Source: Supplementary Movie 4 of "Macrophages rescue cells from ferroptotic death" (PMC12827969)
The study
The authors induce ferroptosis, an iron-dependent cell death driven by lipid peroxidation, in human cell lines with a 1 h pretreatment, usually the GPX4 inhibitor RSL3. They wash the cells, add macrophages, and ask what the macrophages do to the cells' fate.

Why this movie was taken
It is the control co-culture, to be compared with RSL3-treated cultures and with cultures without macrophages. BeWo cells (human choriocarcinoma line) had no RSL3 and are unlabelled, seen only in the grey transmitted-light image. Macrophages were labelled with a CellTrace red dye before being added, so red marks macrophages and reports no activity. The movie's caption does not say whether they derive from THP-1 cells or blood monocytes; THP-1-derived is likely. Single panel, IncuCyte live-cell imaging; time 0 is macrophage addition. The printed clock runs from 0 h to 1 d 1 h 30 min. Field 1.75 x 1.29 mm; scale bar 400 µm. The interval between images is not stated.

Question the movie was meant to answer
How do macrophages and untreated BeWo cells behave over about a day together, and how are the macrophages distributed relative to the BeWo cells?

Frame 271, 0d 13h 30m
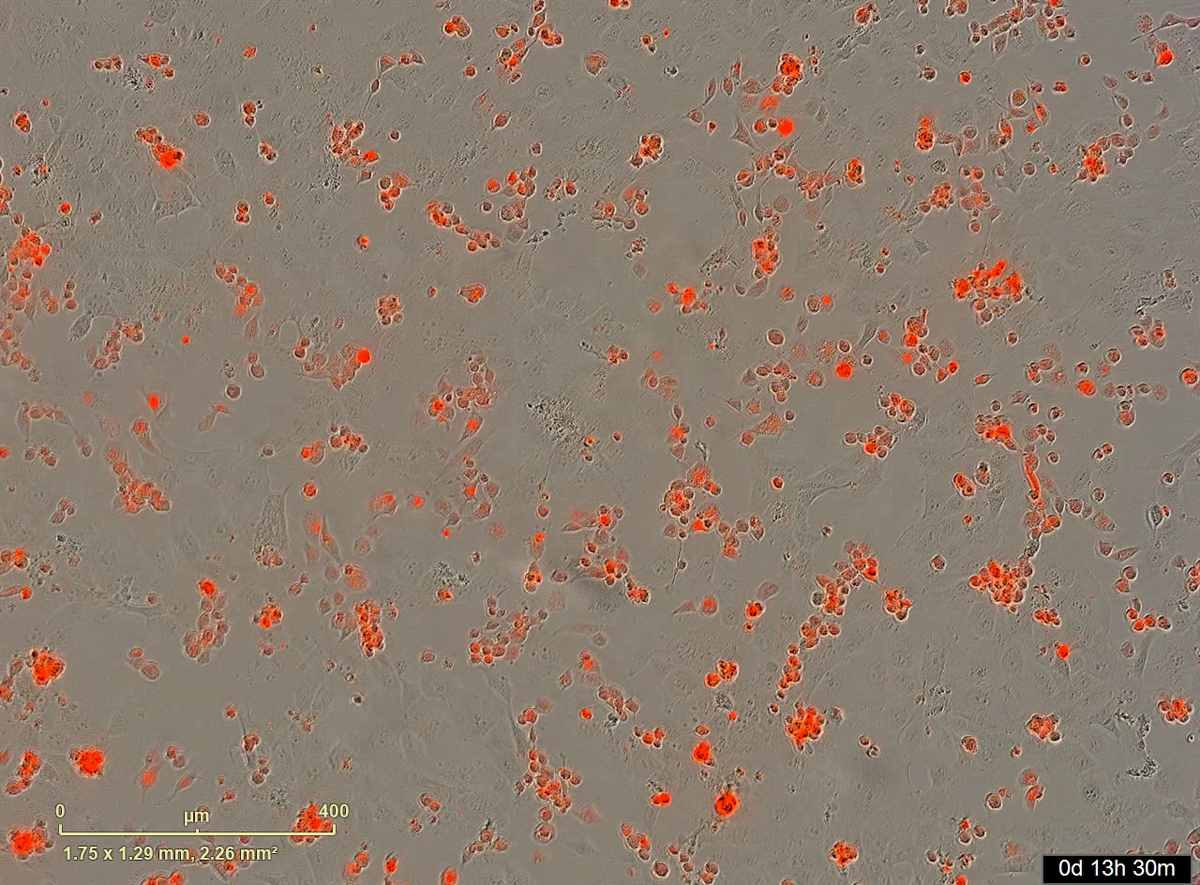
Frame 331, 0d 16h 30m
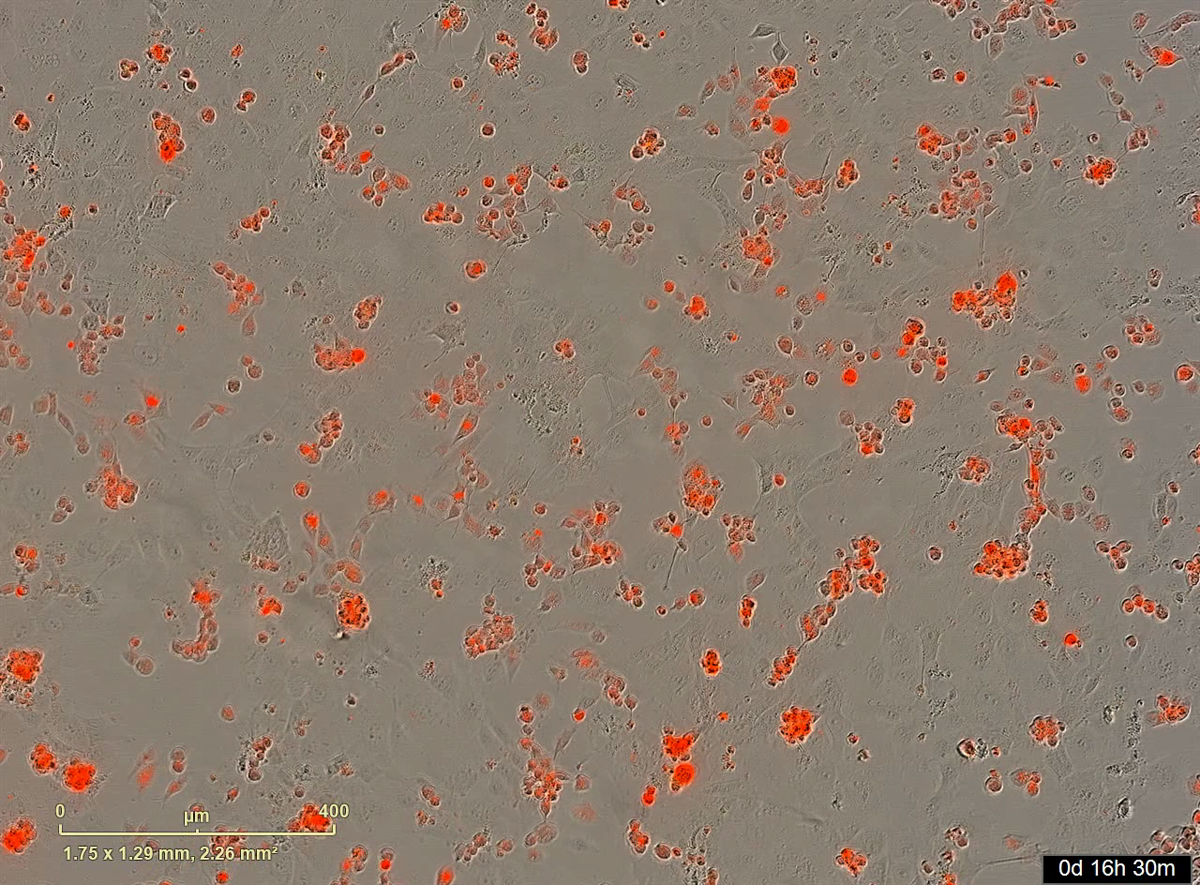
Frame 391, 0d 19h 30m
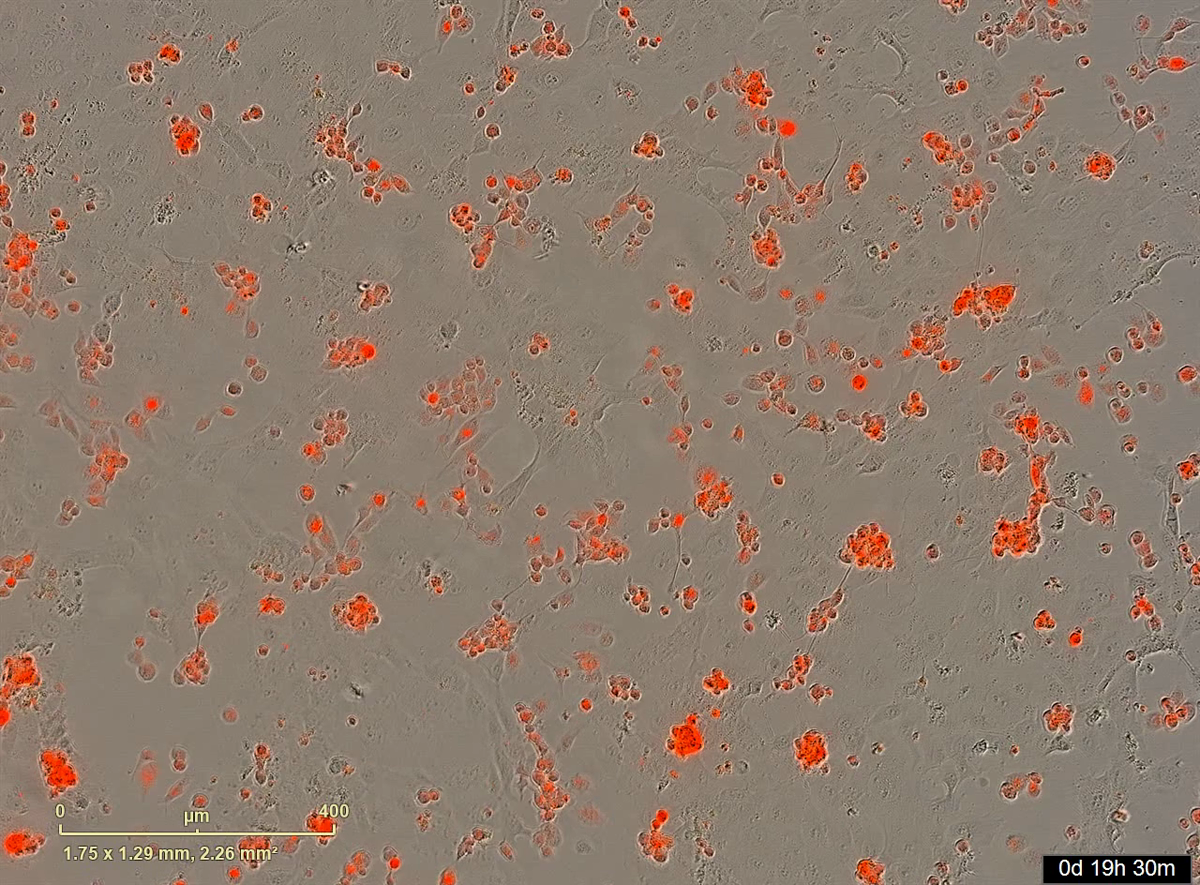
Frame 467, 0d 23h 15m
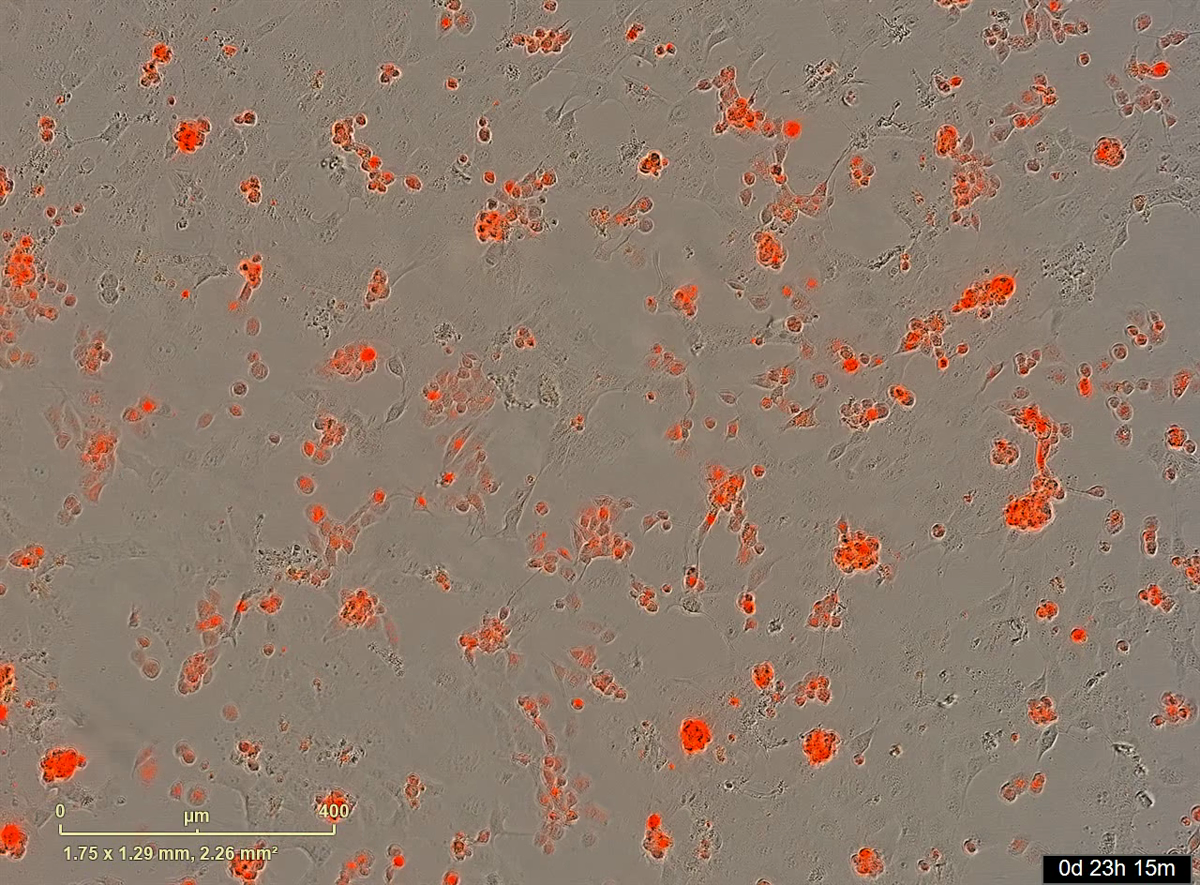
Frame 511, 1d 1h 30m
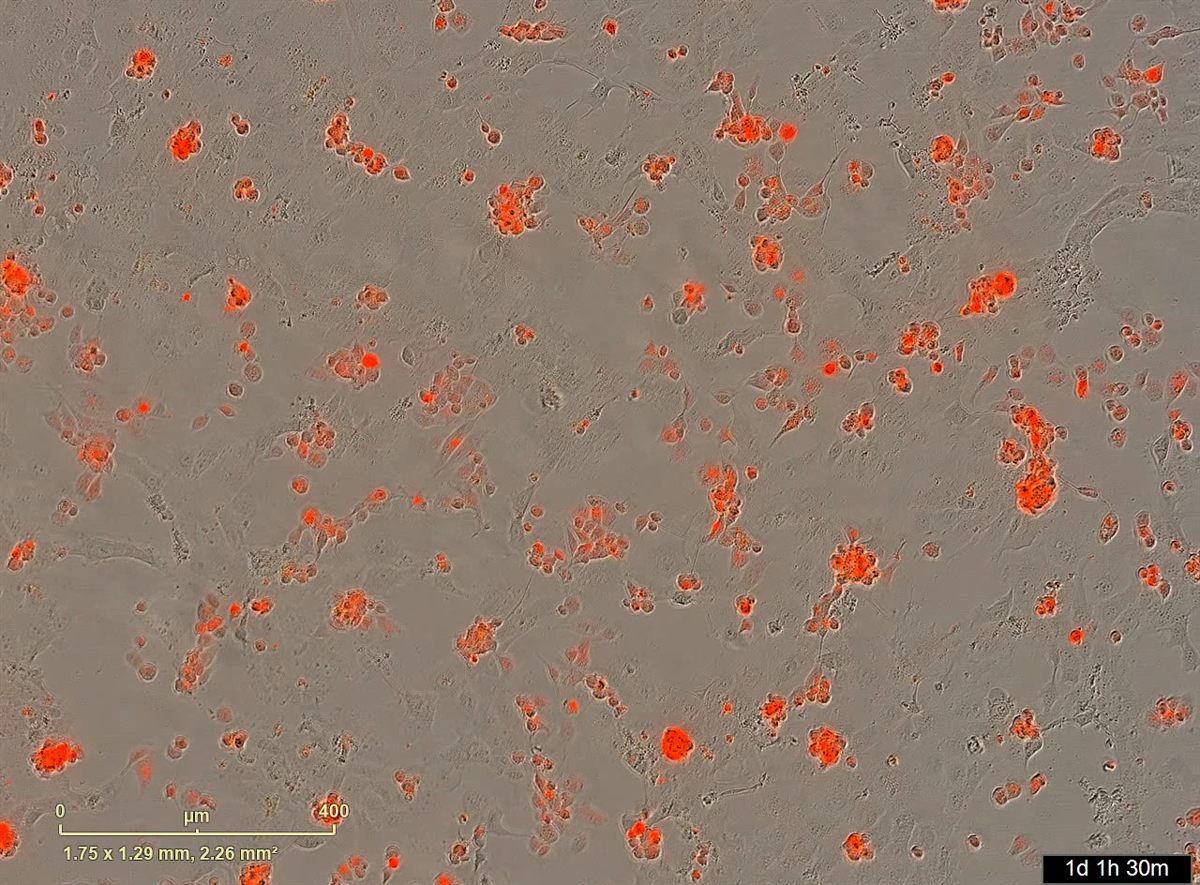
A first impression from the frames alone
A second macrophage state: pale, elongated cells lying roughly parallel, alongside bright compact clumps. Seen: while other groups tighten into bright clumps, the mid-field group stays broad and pale and shows parallel oblique streaks of CellTrace by about 21 h; the low-centre column also consists of elongated, weakly labelled cells. The notes mention the pale group but do not explain its order. Dye thinning in spread cells can account for the pallor. Inference: local footing such as bare substrate, matrix or grooves between BeWo cells may favour spreading and alignment over balling up. Macrophage subpopulations, or dye passed to other cells, are alternatives.

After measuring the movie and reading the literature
Some macrophages spread pale while neighbours clump
In the untreated culture one of three named groups of dye-labelled macrophages stays flat, broad and faint while most of the field draws into bright clumps, but the supposed parallel order of these cells comes down to about two spindle-shaped cells lying side by side.

What could not be tested comes first. The movie has one plane, no height and no state marker, and cells inside the groups could not be segmented singly, so why the pale cells are pale is untested. The footing idea was tested and came out against, though with an imperfect control.

Macrophages added to untreated BeWo cells start scattered and round, and many gather into clumps: dye area falls 38% over 25 h and the mean rises. The first reader noticed a mid-field group that does not follow, and that holds for 1 of the 3 places named. Its box keeps its area (ratio 1.06, field median 0.57) while its mean falls (0.87, median 1.22), a pairing met in 1 of 185 overlapping boxes; the place was picked after it was seen. The cells are flat with sharp outlines, so this is not a focus error. The column and left group did not pale by this measure.

Parallel order is not shown for any of the three. In the pale patch, orientation is ordinary for the field and far below synthetic parallel cells. The oblique streaks just below it are two elongated macrophages and grey edges; one became a spindle from a round bright cell at about 5-7 h. The column has a strong axis at frame 390 (dye 0.54, 99th percentile) and a fairly strong grey axis later, and the left group has one at frames 231-300 (95th-98th). These favour the reader, but by eye they follow a chain of mainly rounded cells and the outline of a clump with a few flat cells. Across the field, elongated neighbours are not aligned, in 5-8 pairs.

A second state is not needed: brightness is one continuum, and one cell changed shape in view. Thin spread dye against stacked cells is the simplest account, but is inferred. Single-cell area rises with brightness (rho 0.64) and total dye fell 29%, neither of which simple thinning predicts. The pale group does lie on low BeWo texture, yet so does the left clump, and texture does not predict brightness over 34-39 blobs.

The paper reports clustered adherence; its Fig. 3 pictures a flat pale group beside clumps without comment, and Figs 4 and 6 add nothing on shape. Coexisting round and spindle macrophages are known (PMC6581961). The sighting is sound for one group; the order and the new state are over-read.

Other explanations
1. Bare footing favours spreading. For: the mid patch lies where early BeWo texture is low (5th percentile; by eye a gap between islands). Against: the left group lies on equally low texture (3rd percentile) yet holds a bright clump; across large blobs texture does not predict brightness (rho 0.09, p 0.58, 39 blobs; 0.14, p 0.43, 34 blobs), though the palest third has slightly lower texture (5.6 v 7.1; 5.8 v 6.8). The texture measure misranked control spots in Movie 3 (one sheet spot 3.7, one spot taken as bare 6.4), so the null is weak. About 0.2 as a contributor.
2. Contact guidance by grooves or BeWo edges. For: grey edges run parallel to the two spindles. Against: two cells; no alignment across the field. No groove or matrix stain, so untested. About 0.1.
3. Distinct macrophage subpopulation. For: round and spindle types coexist in monocyte-derived cultures. Against: continuous brightness; 1 visible change of shape. No marker. About 0.12.
4. Dye passed to BeWo. Against: the two spindles trace back to labelled cells. The other pale cells were not tracked one by one, so it is not excluded for them. About 0.05.
5. Optics or compression. For: dye is blocky, which lowers dye coherence and may hide thin aligned dye. Against: sharp outlines in the grey image. About 0.05 for the flat shapes.
6. Initially weak labelling. Not testable without single-cell tracks; may add to pallor. About 0.2.
Probabilities overlap, as several can act together.

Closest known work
Nearest opened: PMC6581961 (passages): monocyte-derived macrophages give round and spindle shapes coexisting in one culture. Same: mixed shapes side by side. Differs: primary cells, no BeWo, no clumping, no time-lapse. Left as new: only that, in one BeWo field, 1 of 3 named groups kept its area and paled while most boxes contracted and brightened; that appearance is already pictured in Fig. 3.
PMC2800192 (opened at passages): PMA-treated THP-1 adhere less firmly than monocyte-derived macrophages and gain cytoplasm and adherence after rest. Likely same cell type; no co-culture.
PMC4510452 (search result only): proteomics of round and spindle subsets.
PMC7357833 (search result only): contact guidance on patterned lines; mechanism only.

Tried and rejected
Structure-tensor order at the named places with synthetic controls: none in the pale patch; some axis in the column and left group, which an outline can also give. Neighbour alignment: none in Movies 4 or 7. Two brightness classes: none. Elongation linked to paleness: none in Movie 4, weak in Movie 7. Single-cell area against brightness: positive (0.64), opposite to simple thinning and threshold-biased. Spindle dye profile against halos of round cells: body dye near the halo range, uninformative; identity rests on the time series. BeWo texture under blobs against brightness: no relation, with an imperfect control. Side result not pursued: final dye area 168k px here against 222k in Movie 7, mean 43.8 against 33.4; one field each, visible in Fig. 3.

